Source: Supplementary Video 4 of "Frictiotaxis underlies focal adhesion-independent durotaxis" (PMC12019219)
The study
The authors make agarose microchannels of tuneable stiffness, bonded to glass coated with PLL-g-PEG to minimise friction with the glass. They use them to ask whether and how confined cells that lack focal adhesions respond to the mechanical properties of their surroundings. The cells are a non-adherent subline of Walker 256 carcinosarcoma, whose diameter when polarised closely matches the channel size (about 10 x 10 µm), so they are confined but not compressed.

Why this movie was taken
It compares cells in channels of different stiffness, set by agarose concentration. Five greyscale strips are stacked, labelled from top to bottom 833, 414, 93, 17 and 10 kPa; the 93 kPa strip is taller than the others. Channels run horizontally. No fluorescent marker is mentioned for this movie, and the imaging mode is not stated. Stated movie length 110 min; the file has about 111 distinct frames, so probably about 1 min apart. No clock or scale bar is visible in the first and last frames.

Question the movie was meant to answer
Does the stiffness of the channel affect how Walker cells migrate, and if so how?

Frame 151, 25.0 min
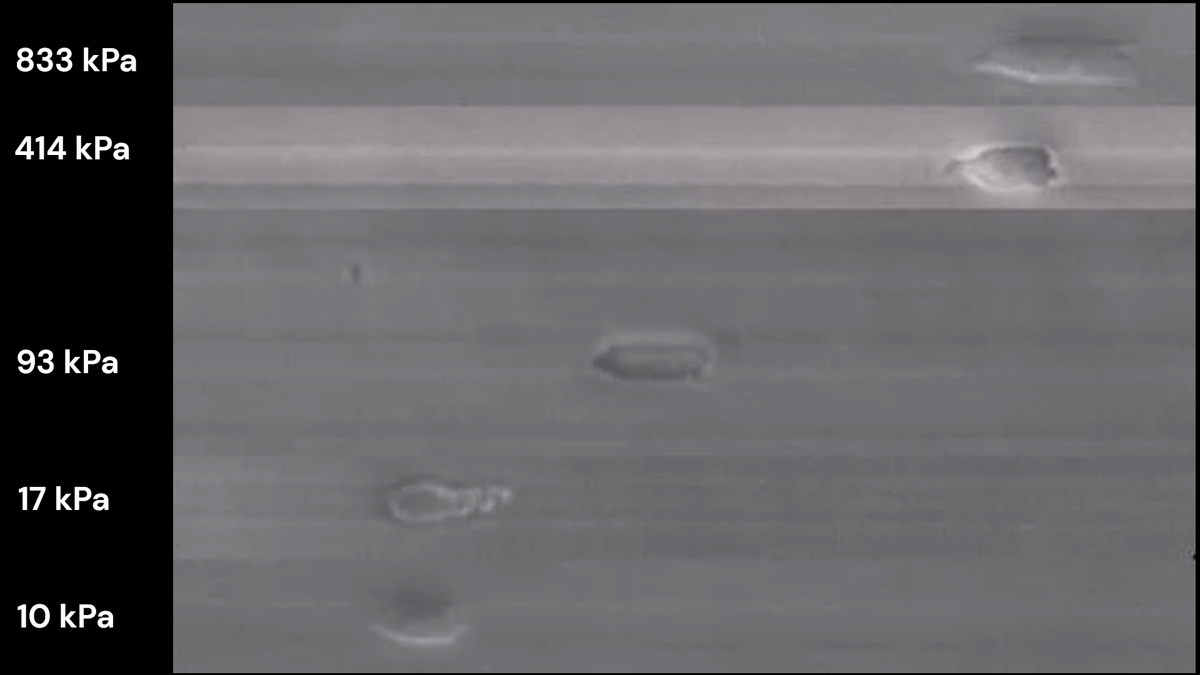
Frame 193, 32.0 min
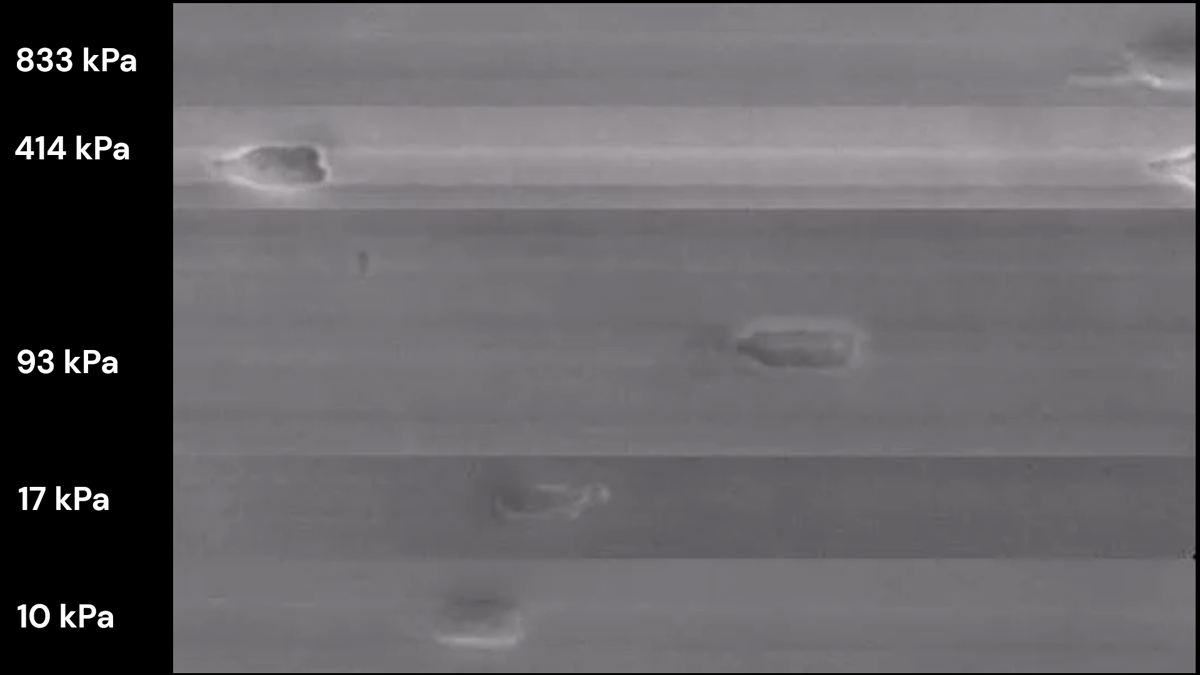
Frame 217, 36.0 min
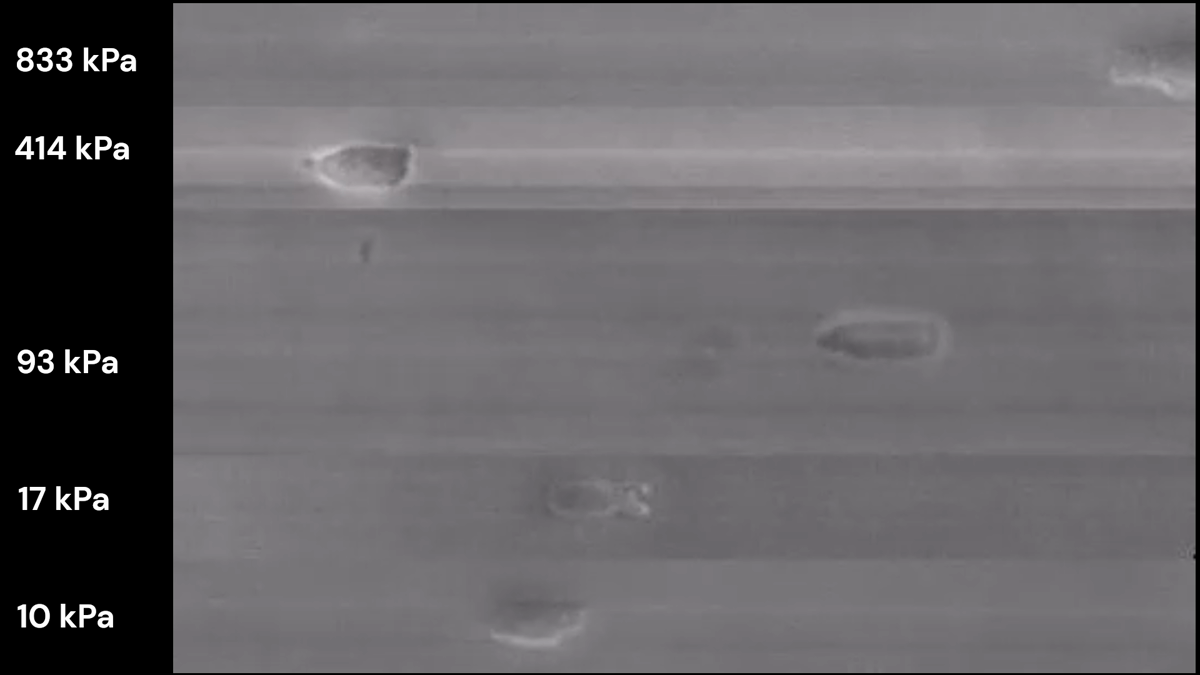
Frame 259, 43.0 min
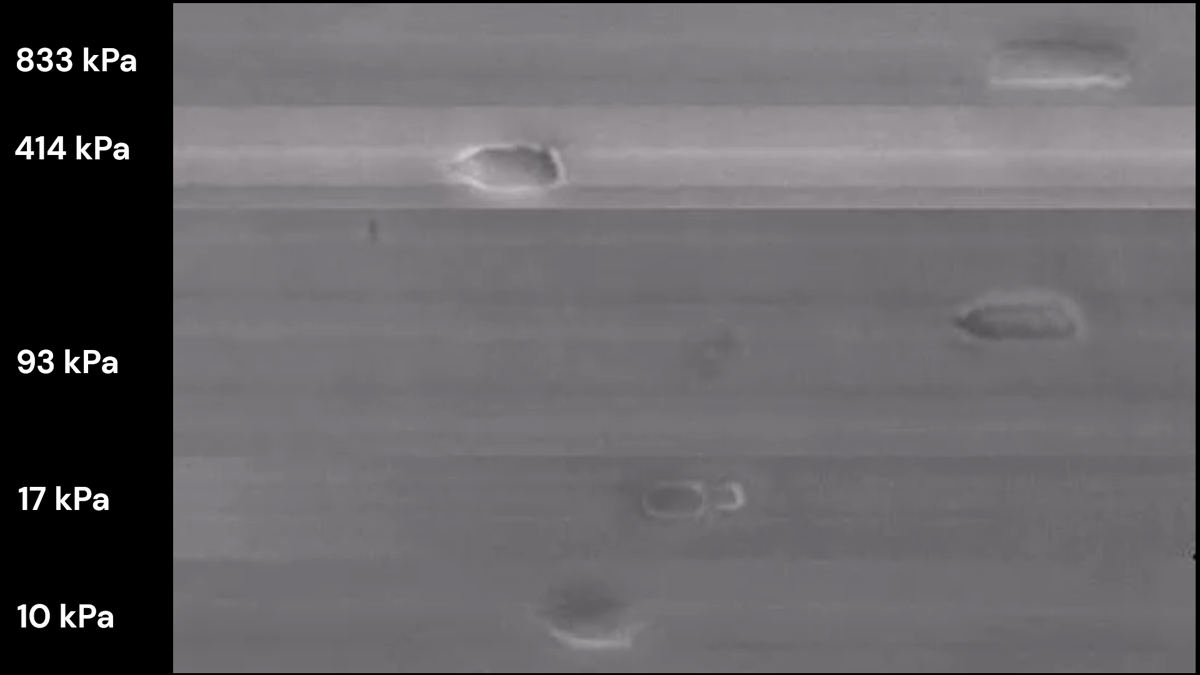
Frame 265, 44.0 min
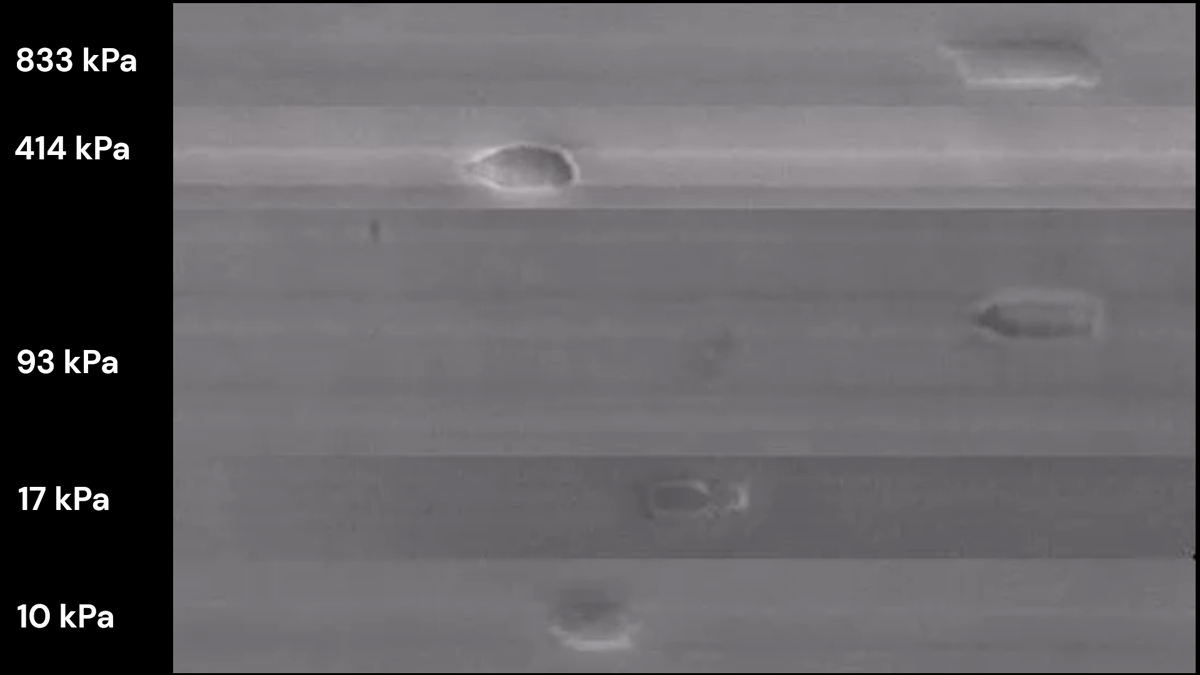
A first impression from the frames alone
The thin rear process may be a backward protrusion, an aborted first reversal several minutes before the committed one. Seen: the rear travels steadily until about 28 min and then stalls. Between 31.3 and 32.0 min a thin wall-hugging process appears, and its tip seems to lie farther back than the rear did a moment earlier. It is gone by 34.5 min. The end becomes knobbed and sets off backward only after about 37 min. Notes 6-7 called this a trailing process that was drawn in, but a passive tail left by a forward-moving body should not extend backward. At 10 and 47 min the same cell makes similar thin wall-hugging processes at its leading end. Inference: the rear gained front-like activity while the old front was still competing, so the polarity switch was a two-step contest and not a single flip.

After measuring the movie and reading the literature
Rear protrusion before one cell turns round
In 1 of 8 turns checked, a confined cancer cell pushed a long thin protrusion out of its rear, drew it in, and turned back a few minutes later; whether this helps cause or predict turning is untested.

Two things first. The claim that rear protrusions precede turning was found in its large form in only 1 of 8 turns, and the tests that would give a mechanism (cortex and myosin imaging at seconds resolution in turning and non-turning cells) cannot be made on this movie.

The cell in the top strip moves right, stalls at the frame edge and returns. While it travels steadily its rear advances 31.5 +/- 4.4 px a minute and never steps back. Between 31 and 32 min the rear edge on the lower wall jumps back 43 px, about 30 px behind any earlier rear point, while the body edge still moves forward. The background does not shift. In the other four strips 0 of 222 rear steps go back more than 20 px. The tip is drawn in for three minutes and the rear sets off backward from 36 min. An upper-wall process had appeared at 29-31 min. These resemble the processes at this cell's own leading end, and the paper calls this migration bleb-based, so I infer rear blebs.

The strip labelled 833 kPa is a mirrored, enlarged copy of a cell in Supplementary Video 2: 8 of 8 sampled minutes match at +189 frames, correlation 0.95-0.98. Video 2 is described as 1% agarose, 11 kPa by the Fig. 7 caption. The descriptions conflict; I cannot tell which is right. The cell's speed, about 9 um/min, fits the 833 kPa group in Fig. 3f better than the 11 kPa group. The copy shows the old front, which had stalled by about 30-31 min. That weakens the idea of two ends both driving.

Other turns: in Video 8 the rear blebs for many minutes before turning at about 21 min, with small backward steps from 4.7 min, so the blebs do not time the turn. One Video 2 turn possibly shows a withdrawn rear process; five turns do not. In one Video 2 channel the long processes before two turns are at the old front. Small blebs would be missed in Video 2.

The paper already shows a gradual actomyosin switch about 7 min before reversal and leaves the mechanism open. In channel-confined neutrophils, induced reversal is a multi-step tug-of-war.

I conclude that a real, active rear protrusion was seen in one cell. A two-step contest is not established, and its generality is contradicted by most turns counted.

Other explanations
(a) Discrete aborted reversal, a two-step contest: about 12%. For: extension, withdrawal, later turn. Against: front stalled; 1 of 8 turns; in Video 2 row 801 the long thin processes before two turns are at the old FRONT (frames 223-241 and 323-328), so thin processes near a turn are not specific to the rear. (b) Passive tail or retraction fibre: about 3%; contradicted by the 30-43 px backward step. (c) Process already there and brought into view by focus: about 8%; one image per min cannot exclude it and the upper process fades as the lower appears, but the tip then moves continuously. (d) Stage shift, splice or compression: about 2%; zero x shift, and the separately encoded Video 2 shows the same shapes.

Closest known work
PMC8595366 (opened), nearest: HL60 neutrophils in straight channels; the optogenetically stimulated rear gains front character first, a tug-of-war with the old front follows, reversal is a multi-step transition. What is left as new: a spontaneous, large, withdrawn rear protrusion in a non-adherent blebbing cell, in one turn. PMC12019219 (source, opened): actomyosin inversion precedes spontaneous reversal in the same cell line. PMC4749172 (opened): blebbing Walker cells reverse fully within about 10 min of field reversal; no rear-bleb prelude in the passages read. Abstracts only: PMC4598863 (rear cortex prevents unproductive blebbing in Dictyostelium); PMC5010735 (runs and tumbles with alternating blebs and actin protrusions).

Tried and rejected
Stage drift. Video 2 row 43 as an independent repeat: it is the same footage. Low-threshold tracker was noisy, replaced in a check. First Video 2 kymograph ran out of memory, redone in a check. Video 13 seen as nine frames only. Video 2 edge tracking finds the known event as a +15 px step, so it detects one this large but not micrometre blebs; row 801 tracks are partly contaminated by long front processes and debris. Against the reading: row 43 at frame 430 is the same cell turning again; its rear process at 431-433 leads straight into the turn, with no earlier withdrawn one. Row 122 has none. Row 801 at frames 232-233 has a faint rear process, gone by 236, turn at about 242-245, but its rear edge moved back by no more than about 4 px.

